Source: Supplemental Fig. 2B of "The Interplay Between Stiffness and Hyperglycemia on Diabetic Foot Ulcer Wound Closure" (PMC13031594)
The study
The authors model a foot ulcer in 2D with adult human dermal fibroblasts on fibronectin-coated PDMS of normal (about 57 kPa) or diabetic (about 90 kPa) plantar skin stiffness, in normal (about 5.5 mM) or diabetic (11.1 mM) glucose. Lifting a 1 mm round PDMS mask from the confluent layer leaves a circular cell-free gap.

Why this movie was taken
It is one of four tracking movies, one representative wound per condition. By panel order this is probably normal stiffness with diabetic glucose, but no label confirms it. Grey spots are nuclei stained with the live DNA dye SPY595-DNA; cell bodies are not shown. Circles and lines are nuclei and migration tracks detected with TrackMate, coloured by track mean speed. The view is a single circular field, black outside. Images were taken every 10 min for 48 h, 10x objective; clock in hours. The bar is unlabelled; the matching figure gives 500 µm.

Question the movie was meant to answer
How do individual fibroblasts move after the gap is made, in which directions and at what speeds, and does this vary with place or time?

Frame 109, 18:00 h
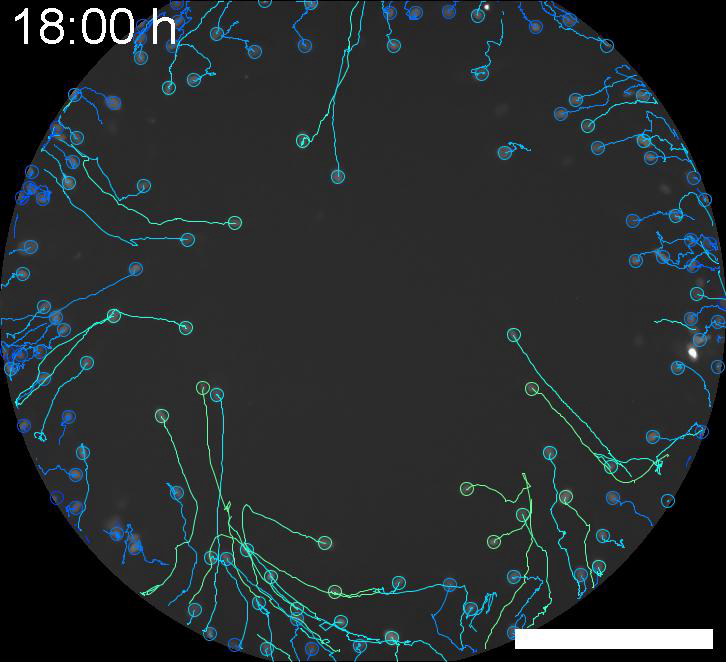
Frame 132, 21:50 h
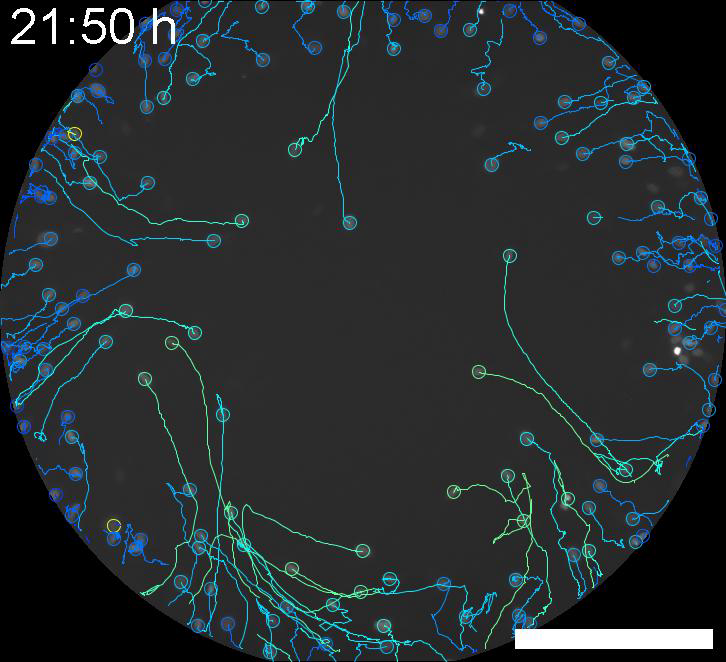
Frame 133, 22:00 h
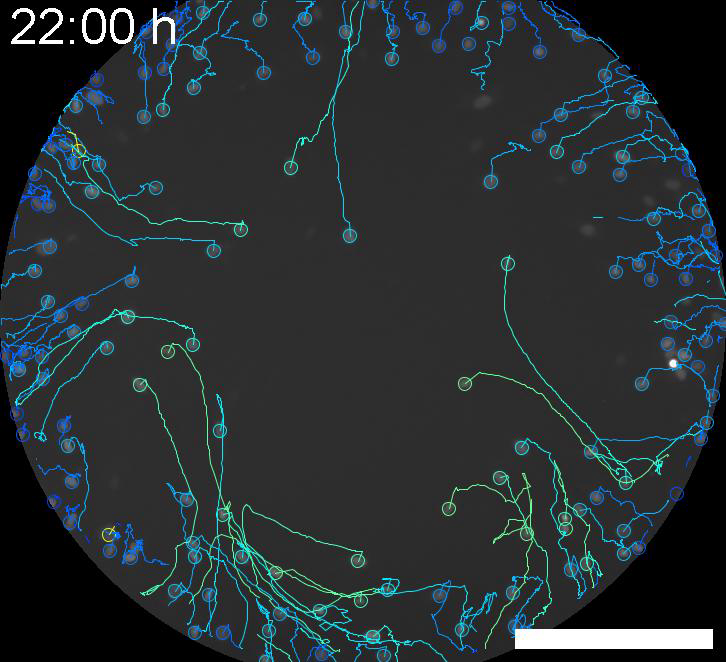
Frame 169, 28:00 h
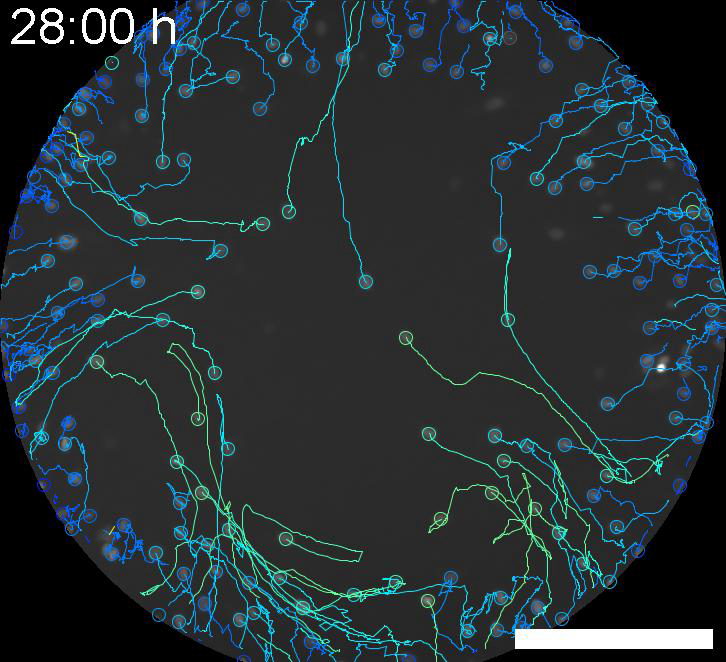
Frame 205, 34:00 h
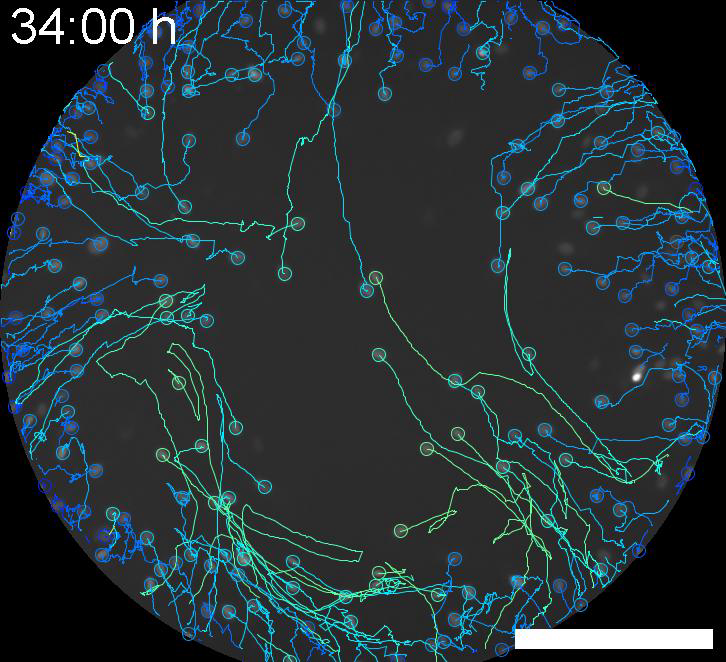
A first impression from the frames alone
One fibroblast shuttles back and forth along a single axis, then probably divides near a turning point. Frames: after its birth near 13 h the cell ran inward until about 22-23 h. It reversed until about 27-28 h, came inward again until about 31-32 h, then drifted back out and reached about its earlier outer turning point by 42-43 h. It brightened there near 44 h and was a close pair by 46 h. The legs lie nearly parallel and side by side, roughly 60-90 µm long. Inference: the cell kept its axis while its front and rear swapped, as a bipolar elongated fibroblast might, rather than repolarising at random. A self-laid fibronectin trail or a stretched cell body could hold the axis. The notes describe the first reversals but not this repeated shuttling.

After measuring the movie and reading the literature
Wound-gap fibroblasts sometimes reverse along one axis
One skin fibroblast crawling into an artificial wound reversed three times along nearly one line before dividing; single about-turns occur more often than chance-like wandering predicts in three of four wounds, but repeated ones are rare.

What cannot be tested comes first: the tracking movie shows nuclei only, so which end of the cell led, and whether it followed a trail or touched a neighbour, is unknown. What follows is about paths.

The cell is real and did what the first reader said. Born near 13 h, it ran inward, went back out, came in again, and drifted out to its earlier turning point. That is three reversals in one cell. The field jumps about 12 px between frames 132 and 133, right at the first drawn turn. The kink is an artefact; the reversal is not, because 74, 59 and 59 px legs follow after correction. If the field is about 1 mm, as the mask and labelled phase movie suggest, these are about 90-110 um. The nucleus brightened at 43.7 h and became two by 46 h, about 2 px from the earlier turn. One division at one place is no evidence of a link.

Is this more than one odd cell? The first reader asked for an excess of near-180-degree turns. Ten of 59 interior tracks here, 21 of 156 in 2A, 5 of 101 in 2C and 17 of 132 in 2D have one. They outnumber intermediate sharp turns in the main movie, 2A and 2D (P 0.006, 0.0005, 0.0015), also after possible track swaps are removed, but not in 2C (P 0.32). Simulated persistent walks fall steadily instead. Repeated shuttling is another matter: 1, 2, 0 and 1 interior tracks have two or more such turns, and the main movie's total of 38 reversals is matched by one simulated walk (37). So about-turns are over-represented in three wounds; shuttling as a habit is not shown.

The likeliest cause is that a long, two-ended fibroblast swaps front and rear. Supplemental Fig. 4 shows such long bodies and one track doubling back, and a lone cell in 2D shuttles in open space, each one cell by eye. The authors favour collisions. Nuclei ahead were no commoner at reversals in three movies and slightly commoner in 2D, but the long bodies make this a weak test. A self-laid trail, as in oscillating epithelial cells, predicts growing excursions and turns at the edge of visited ground; this cell showed neither.

The paper's text and figures do not report shuttling. Reversals on a kept axis are known in other cells. What remains is a modest new case, with one wound per condition, so no claim about glucose or stiffness.

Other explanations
Collision or contact repulsion, about 30%: the authors' own account of turns. At the first turn the nearest nucleus was 27 px away but sideways. A nucleus within 40 px ahead is no commoner at reversals than in the same cells at other times in main 0.13 v 0.15, 2A 0.23 v 0.25, 2C 0.18 v 0.18; slightly commoner in 2D, 0.24 v 0.17. This test has no positive control, and cells are long enough to touch beyond 40 px, so collision is not excluded.
Self-laid trail, about 10%: would hold an axis. The published model turns at the footprint edge with growing excursions; here two turns lie inside crossed ground and legs do not grow (74, 59, 59 px). Untested directly.
Mitosis as trigger: mitosis-bright nuclei near 0.03, 0, 0.04 and 0.15 of reversals (control 0.02, 0.02, 0.03, 0.06); may add some in 2D. The focal division at a turning point is one event, no evidence of a link.
Stage jump: explains the 22 h kink only. 
Track swap: turns with another nucleus within 9 px were removed; excess stays in main, 2A, 2D (P 0.0045, 0.0048, 0.0048 at 20 px).
Chance in a persistent walk: one cell alone cannot exclude it; the angle histogram argues against it in 3 of 4 wounds.

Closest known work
PMC8257581 (passages opened): nearest. Isolated MDCK epithelial cells on fibronectin lines oscillate for many hours with polarity reversals, attributed to self-laid footprints; it cites oscillatory migration in several cell types. Same: long runs reversed on one axis. Differs: epithelial cells, patterned lines, growing amplitude.
PMC3522601 (passages opened): isolated bipolar Schwann cells change direction spontaneously; myosin inhibitor at the front makes the tail the new front. Differs: cell type, no shuttle statistics.
PMC13031594 (source, opened): collision-guided turns only.
PMC5473823, PMC10431708: listings only.
Left as new: only that single about-turns are over-represented in dermal fibroblasts in unpatterned circular gaps in 3 of 4 wounds.

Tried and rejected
Went against the reading: no excess in 2C at 20 px (P 0.32) or 30 px (P 0.30), though present at 15 px (P 0.02); 2D weak at 30 px (P 0.045; 0.18 after swap removal); repeats rare; main reversal total 38 against simulated 37, 32, 15. A looser detector over all tracks flagged 8, 5, 3, 12 cells with two or more reversals, most not checked by eye; simulated walks gave 5, 3, 1 for the main movie. Bootstraps treat tracks as independent, though fragments and sisters are not; one wound per condition. Ring-only tracking stuck on line corners and was replaced. A check returned nothing. The searches in checks turned up nothing on shuttling fibroblasts in wounds.

